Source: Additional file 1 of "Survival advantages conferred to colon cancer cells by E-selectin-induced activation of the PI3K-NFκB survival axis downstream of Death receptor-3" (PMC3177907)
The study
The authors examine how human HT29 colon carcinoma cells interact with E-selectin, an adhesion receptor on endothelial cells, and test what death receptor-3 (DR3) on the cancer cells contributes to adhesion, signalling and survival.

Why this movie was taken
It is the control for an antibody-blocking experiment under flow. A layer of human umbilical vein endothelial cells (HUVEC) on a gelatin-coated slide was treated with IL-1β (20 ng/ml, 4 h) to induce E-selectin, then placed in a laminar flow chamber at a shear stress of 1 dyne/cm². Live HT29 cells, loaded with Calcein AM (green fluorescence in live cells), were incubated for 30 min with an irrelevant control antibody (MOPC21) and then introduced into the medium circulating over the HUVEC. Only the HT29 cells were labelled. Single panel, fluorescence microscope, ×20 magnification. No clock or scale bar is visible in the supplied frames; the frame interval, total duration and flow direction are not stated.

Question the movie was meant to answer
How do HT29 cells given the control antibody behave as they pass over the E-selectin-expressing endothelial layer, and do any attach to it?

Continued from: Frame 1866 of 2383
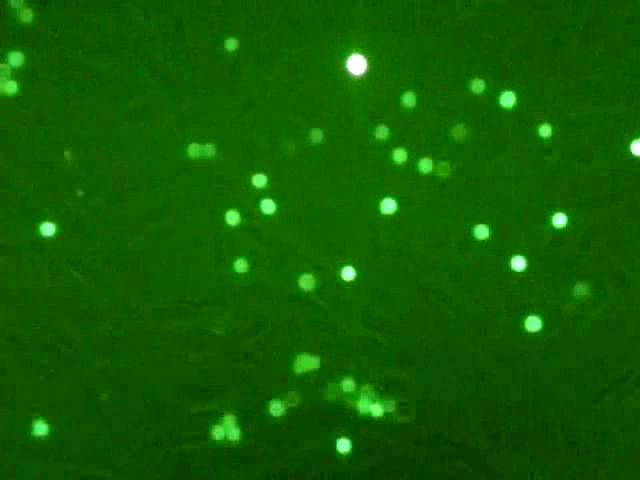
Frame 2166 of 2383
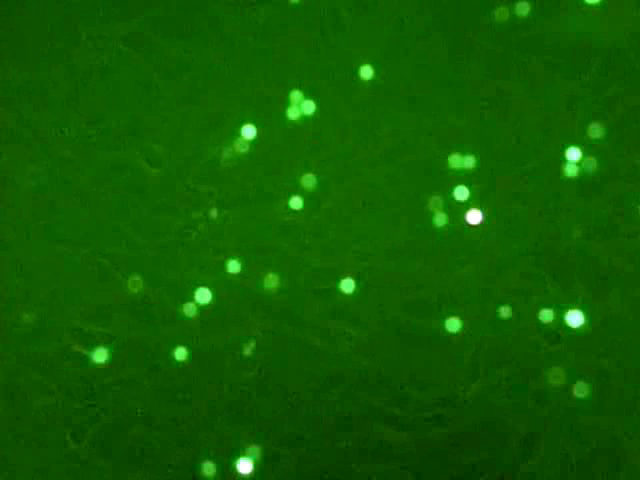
Every HT29 cell that can be followed in this stretch of endothelium is arrested. Once the stage settles, singles, touching pairs and small groups hold their places to within a small fraction of a cell diameter. They include isolated cells with no neighbour to brace them. The last long, nearly still view had several rollers; here there are none. Perhaps weakly bound cells had already left and those remaining had gathered enough bonds to stop, or this patch of HUVEC may simply be more adhesive. Neither that nor E-selectin's share can be read here. The earlier rollers were lost to the stage move, not seen to arrest or detach.

The drag has not gone away. One cell streaks just upstream of a bound trio and a broad haze passes, probably high above the monolayer, yet neither leaves a captured cell or dislodges a resident.

The cells remain round. One has a faint strand on its downstream side; a stretched membrane tether should trail upstream, so this is more likely a protrusion or endothelial texture.

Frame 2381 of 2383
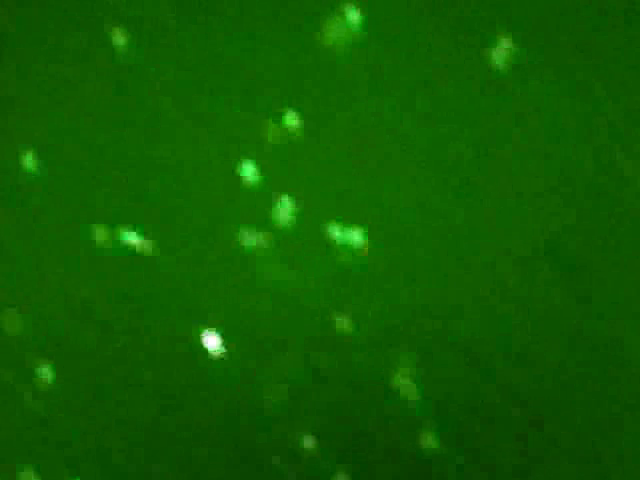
The endothelium still holds its arrested HT29 cells as the run ends. The trio, the pair beside a very bright cell and the row near a second very bright cell can be followed across several stage moves with spacing intact, so these cells remain bound. A very bright cell streaks through and leaves no new resident; another passes over a dim pair that was already there.

Adherent cells extend close to a straight dark border, probably the chamber's side edge, parallel to the inferred flow. Shear probably falls there, so arrest at this site need not reflect 1 dyne/cm². A large teardrop-shaped body nearby, several cell widths long, could be an aggregate, debris or a spread cell, and is no evidence of spreading.

The last views are defocused and smeared together by stage movement, so their dimmer cells indicate neither calcein loss nor release.

Under MOPC21, then, many cells arrest, some roll and most passers escape; the roles of DR3 and E-selectin need the blocked comparison.

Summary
Inflamed endothelium catches HT29 cells when enough adhesive bonds form to resist drag; in other work, HT29 cells both roll and arrest on immobilised E-selectin and do neither on control surfaces (PMC2822933). Real times are unknown, so I give frames. Several dozen cells were already bound at frame 1, so most capture preceded the movie. Through the stage moves, most singles, pairs and clusters kept their spacing and stayed round, while free cells streaked past. The stream pulses about every 12 frames; the cells that seemed to stop together around frame 246 were in one slack phase, and none stayed. A very bright cell dragged slowly over a heap (frames 191–213), then let go. In the long, nearly still view (frames 301–1061) a few cells rolled or slid right to left while most held; two leapt and were caught again, and one of these was later swept away. At least half a dozen more rolled between about frames 1169 and 1297. Two cells were newly caught between frames 1426 and 1511; one left view still creeping and the other rolled slowly until at least frame 1866. Later, every cell that could be followed was arrested (frame 2166), and residents held to the final, defocused views (frame 2381).

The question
The movie answers the descriptive question clearly: HT29 cells given MOPC21 do attach to the endothelial layer. Many are arrested (frames 1, 296, 1426, 2166), a minority translocate slowly, probably rolling (frames 301–1061, 1169–1297 and 1493–1866), and most visible passers escape. It answers only partly how cells become attached: both new captures (near frames 1449 and 1493) went from fast travel to slow creep and were never seen to arrest, and stage moves prevent an attachment rate. Alone it does not show that E-selectin holds the cells, or that DR3 contributes. In the companion films, a rough count of cells holding still gives about 38 per view here and 43 with control siRNA, but about 13 with anti-DR3 antibody and about 4 with DR3 siRNA. That fits a DR3 contribution, but these are single films with freely chosen fields and unknown cell input. Matched fields and times, E-selectin blockade and unstimulated HUVEC are still needed.

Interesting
1. Rolling follows the pulse. Rollers advance while the stream is strong and almost stop when it slackens, whereas arrested cells hardly move in either phase (frames 313–1061, 1533–1853). I am fairly sure of this; the pump as the source of the pulse is a guess. Drag therefore swings during the run, and 1 dyne/cm² is probably an average. Test: repeat with steady flow and measure roller speed and release.

2. Rolling cells leap and are caught again, including over open HUVEC (frames 745–773, 1841–1849), and one was released for good (frames 913–917). These leaps and the heap cell's release fall near the strong phase of the pulse, as expected if peak drag breaks a small number of bonds, but there are few of them. Test: fast imaging with timestamps over labelled E-selectin, with graded blocking antibody.

3. Adhesion is patchy, from isolated arrested cells to a probably multilayered heap (frames 171–196). Patchiness is clear; its cause is not. Preformed aggregates, E-selectin-rich HUVEC or capture by bound cells are all possible. Test: filter to single cells, map E-selectin, and film from first perfusion.

